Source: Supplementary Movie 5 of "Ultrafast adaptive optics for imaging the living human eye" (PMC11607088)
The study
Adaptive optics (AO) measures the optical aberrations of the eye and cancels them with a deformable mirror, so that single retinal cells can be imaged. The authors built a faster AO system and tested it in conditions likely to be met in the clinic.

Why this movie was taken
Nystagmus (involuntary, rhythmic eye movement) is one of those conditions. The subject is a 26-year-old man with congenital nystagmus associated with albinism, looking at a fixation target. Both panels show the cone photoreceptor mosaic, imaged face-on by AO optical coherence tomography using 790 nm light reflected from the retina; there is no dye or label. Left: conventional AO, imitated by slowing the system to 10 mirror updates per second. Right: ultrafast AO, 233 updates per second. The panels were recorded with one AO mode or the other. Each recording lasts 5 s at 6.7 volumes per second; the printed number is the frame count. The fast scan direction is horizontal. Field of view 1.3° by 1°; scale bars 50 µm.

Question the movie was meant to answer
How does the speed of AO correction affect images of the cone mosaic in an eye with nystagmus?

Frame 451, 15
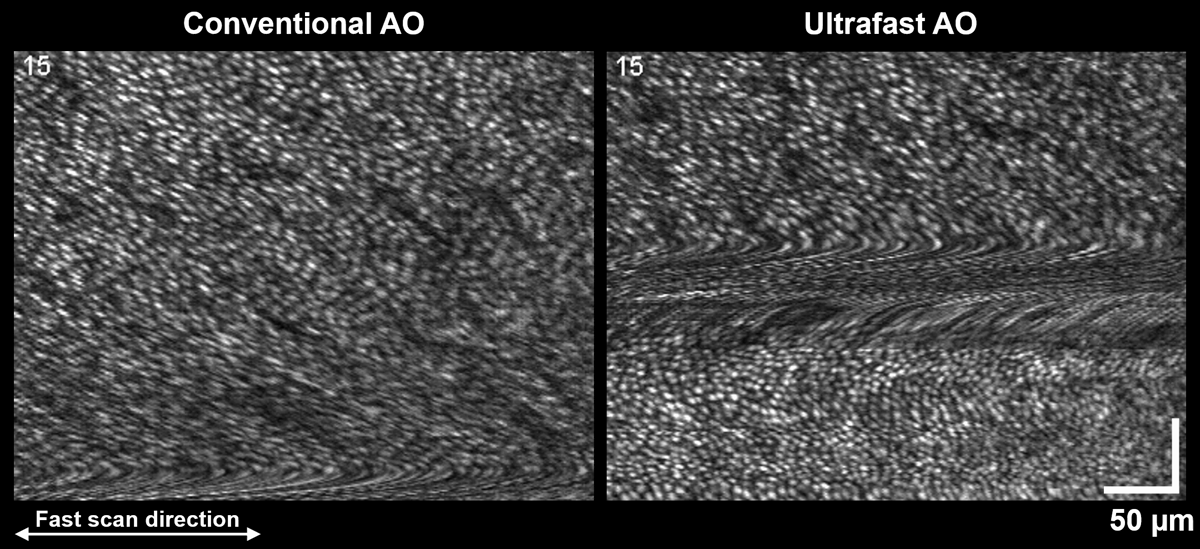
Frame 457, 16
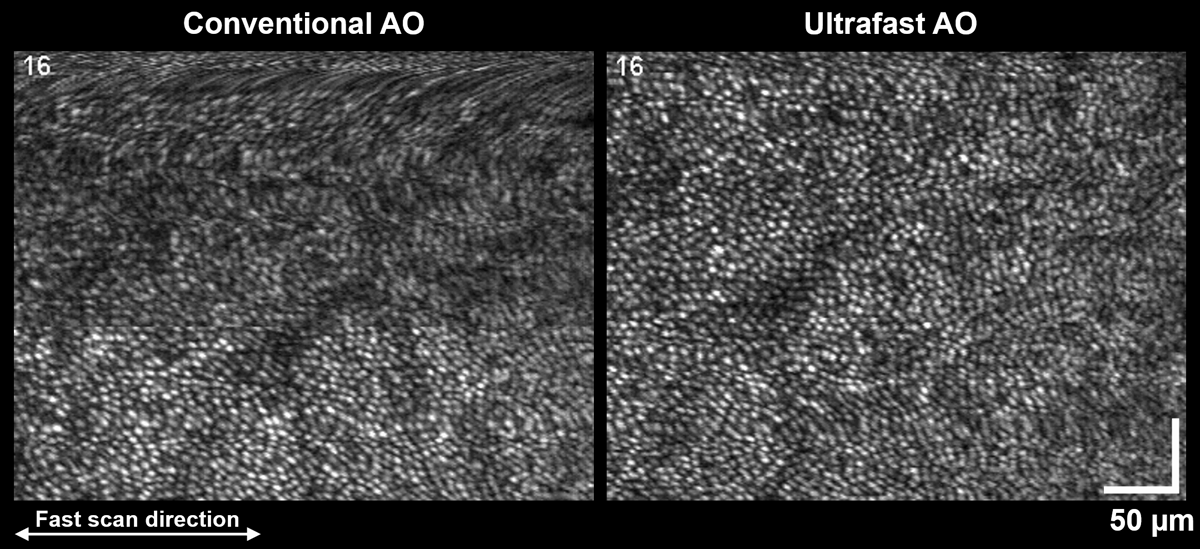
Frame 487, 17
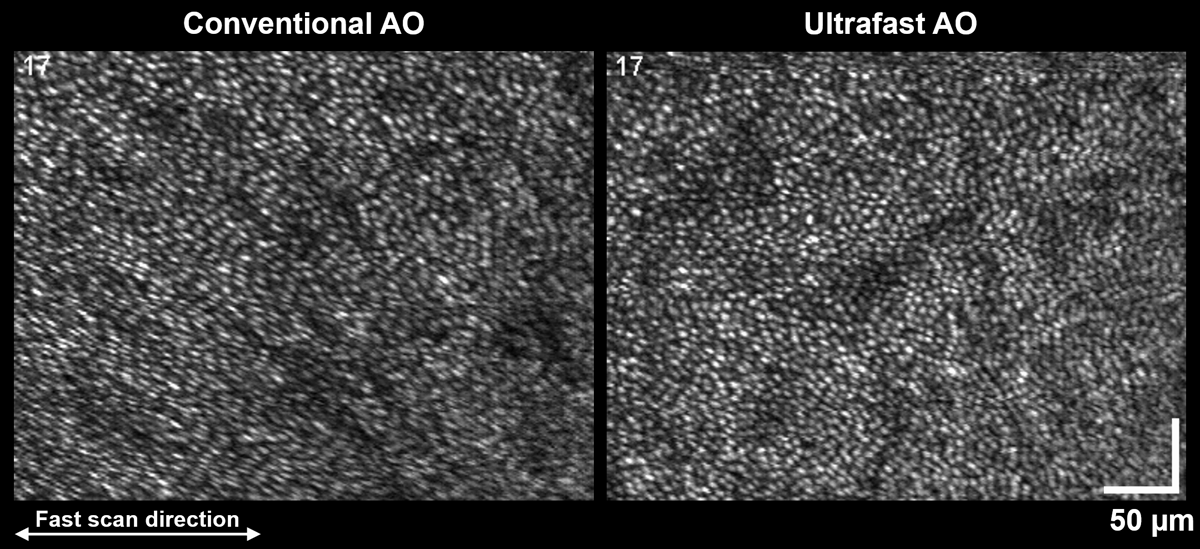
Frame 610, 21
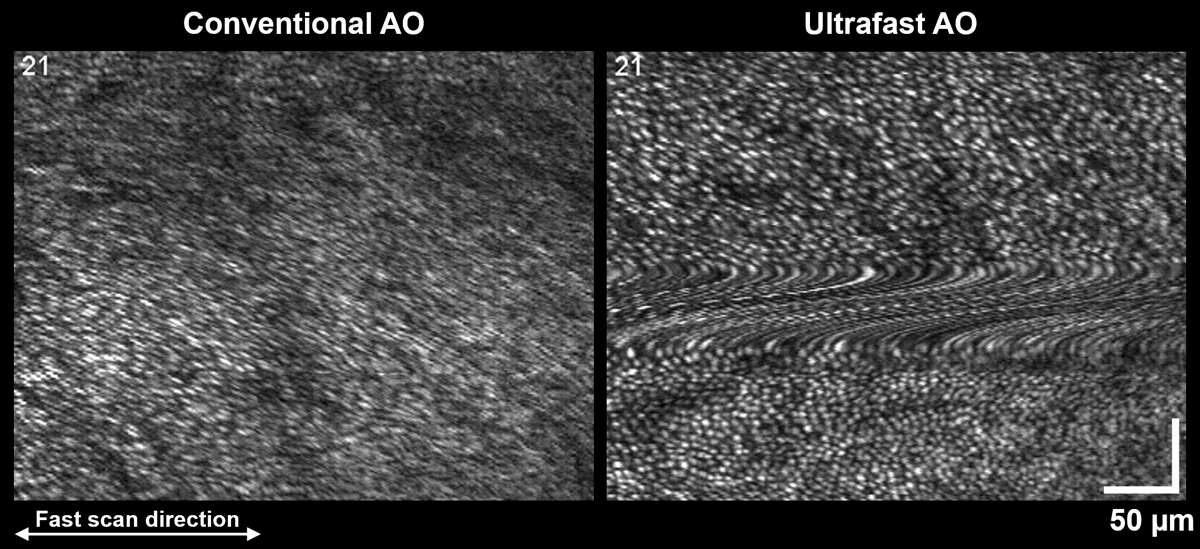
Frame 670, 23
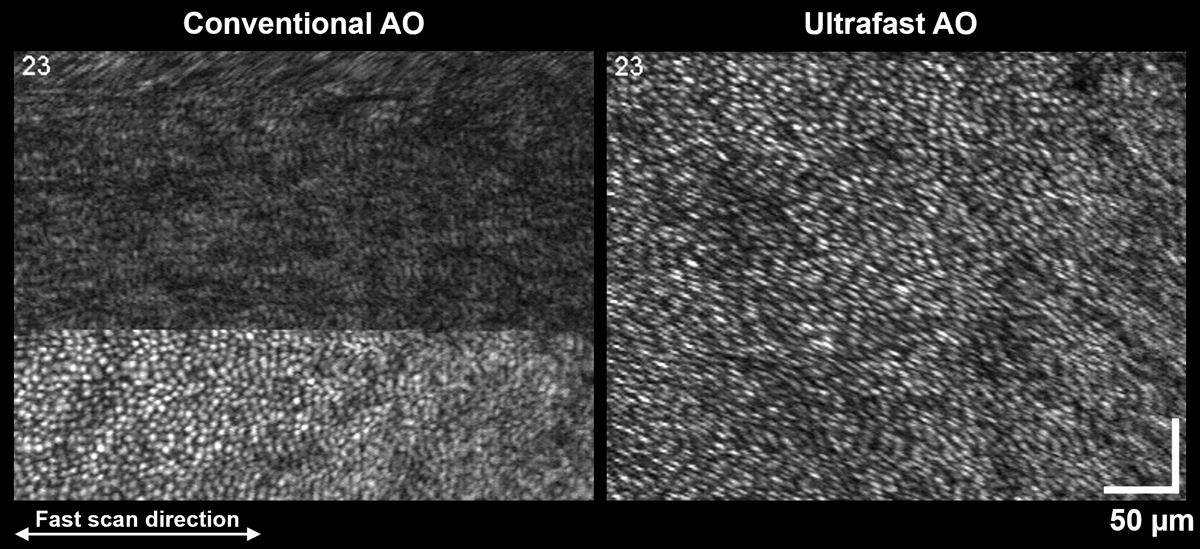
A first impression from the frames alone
A mirror left alone can keep cones bright at peak eye speed, while the fast loop dims at that moment. Flattened conventional rows stay narrow and bright in volumes 13, 18 and at both ends of 31, then fade as the movement ends. Ultrafast rows lose contrast at the fastest point. Bright conventional rows suggest that speed alone, through fringe washout or smear along a line, does not force contrast loss. Two inferences follow. The pupil may sweep through a position that suits the old correction and then leave it, or the fast loop may briefly apply wrong corrections built from wavefront images smeared by the movement. If the second is right, holding the mirror still during quick phases could beat updating it. The speeds differ between recordings and the retina may differ, so this is not yet a fair comparison.

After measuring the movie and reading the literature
Slowly updated mirror stays bright during eye jerks
In one eye with nystagmus, cone images taken with a slowly updated corrective mirror kept or gained brightness at peak eye speed in 11 of 15 jerks, probably because the eye was near the position the mirror had been set for, while images with a fast mirror lost brightness in 13 of 13, one of them by only 1%.

Nystagmus makes this eye drift slowly, then jerk back. The first reader saw cones stay bright during jerks with a slow mirror and fade with a fast one. Untested first: no wavefront or pupil record accompanies the movie, so causes are inferred, from one subject and one recording per mode.

Seen: at similar peak speeds (about 28 and 27 um/ms), conventional rows held or gained brightness in 11 of 15 jerks (median ratio 1.05) and ultrafast rows lost it in 13 of 13 (median 0.84; one by only 1%). One cited example is wrong: at the bottom of volume 31 rows are dim at peak speed, brighten as the jerk slows, and are cut off by a mirror update that makes them worse. And the ranking of the two modes is not shown to reverse: contrast divided by brightness falls with speed in both and is equal at high speed.

Speed alone does not explain the brightness difference: each A-scan takes about 1 us, and conventional brightness does not fall with speed.

The conventional behaviour fits a stale but position-matched correction. I tracked the eye, rebuilt the mirror clock from visible steps, and compared brightness with distance from where the mirror's shape was measured: within-volume rho -0.80, negative in 28 of 32 volumes, against -0.18 to 0.19 with other volumes' traces. The eye drifts off its corrected position; the jerk carries it back through and past. The relation is weak within 150 um and depends on a fitted latency. Pupil shift and field angle are not separated.

The ultrafast dip is unsettled. A jerk of about 25 ms strains a 38 Hz loop, and Fig. 8 shows fast-loop error spikes at fixation changes. Plain lag predicts about 5% loss against 17% seen, by the conventional curve. The dip is centred on peak speed (-1.3 ms), not after it, which counts against plain lag and against other delayed loop errors too. Smeared wavefront images are unlikely at 0.126 ms exposure. A degraded conventional baseline leaves more room to rise, and separate recordings may differ.

The paper calls microsaccades uncorrectable in both systems; its review file gives the bandwidth reason. Fig. 9 shows bright and dark bands without comment. Supplementary Fig. 2b was not viewed. What remains new is the measured position matching, a new case of a known stale-correction problem. Whether freezing the mirror helps is untested; logging wavefront error and pupil position through interleaved freeze and update jerks would decide it.

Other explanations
1. Speed alone (fringe washout or line smear). Against: about 1 us per A-scan means 0.03 um of travel at 30 um/ms (calculated), and conventional brightness does not fall at matched speed. For: contrast/brightness falls with speed in both modes. 5% for the brightness dip; it or resampling may explain much of the shared contrast loss.

2. Wavefront images smeared by movement (reader's version). Against: 0.126 ms exposure, about 4 um of travel; authors judge rolling shutter inconsequential, from average spectra, not jerks. Not directly tested. 7%.

3. Plain loop lag. For: over all rows, a 5.3 ms lag gives -17% per 100 um, near the conventional -15%. Against: around jerks it is -9.8%; the conventional curve predicts about 5% loss at 138 um against 17% seen; the dip is centred -1.3 +/- 0.7 ms from peak speed (11 events; range -3.6 to +5.9), not about +2.7; with both terms fitted, speed keeps its effect (-0.087, CI -0.143 to -0.020) and lag does not. 30% as full cause. The early dip also counts against any delayed loop error.

4. Ceiling: the conventional baseline starts degraded and can rise, the ultrafast one can mainly fall. Contributes; not removed by matching speed.

5. Unmeasured differences between two separate recordings (pupil centring, depth selection, display scaling, retina). Within-volume comparison reduces but does not exclude this. 15%.

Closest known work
Nearest opened: PMC11607088 (the source). Same data, bandwidth argument, wavefront-error spikes at fixation changes. Left as new: the measured link between conventional brightness and distance from the mirror's measurement position, and opposite brightness changes at peak speed.

PMC11407263 (opened, keyword passages only): cone image quality follows pupil diameter; no mirror timing in jerks in those passages.

PMC6157757 (opened, keyword passages only): isoplanatic patch depends on pupil portion; montaging otherwise.

Abstract openings only, not opened: PMC9187716 (pupil and retinal tracking in an AO instrument), PMC5336222 (fast line-scan AO against motion distortion), PMC8132001 (AOSLO success in albinism).

Ten searches found no report, but the collection is incomplete: earlier pupil-tracking AO work recalled from memory was not found and is an untested lead.

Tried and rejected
A first panel crop (rows 70-515) was wrong, replaced by rows 51-500. Single-row tracking was too coarse; a three-row lag with a smooth path was used. Eye position at the mirror update with short exposure and no latency predicted brightness poorly (rho -0.19), as did time since update (-0.26) and speed (+0.19); deliberately mistimed clocks still gave -0.27 to -0.62 against -0.72, because neighbouring timings overlap. Raw contrast was dropped as main measure because of resampling. Per-volume display normalisation was suspected; bright and dim levels across volumes correlate weakly (-0.23, p = 0.18), so it is neither shown nor excluded. Volume 31's absolute position is unreliable; omitting it leaves rho at -0.80.

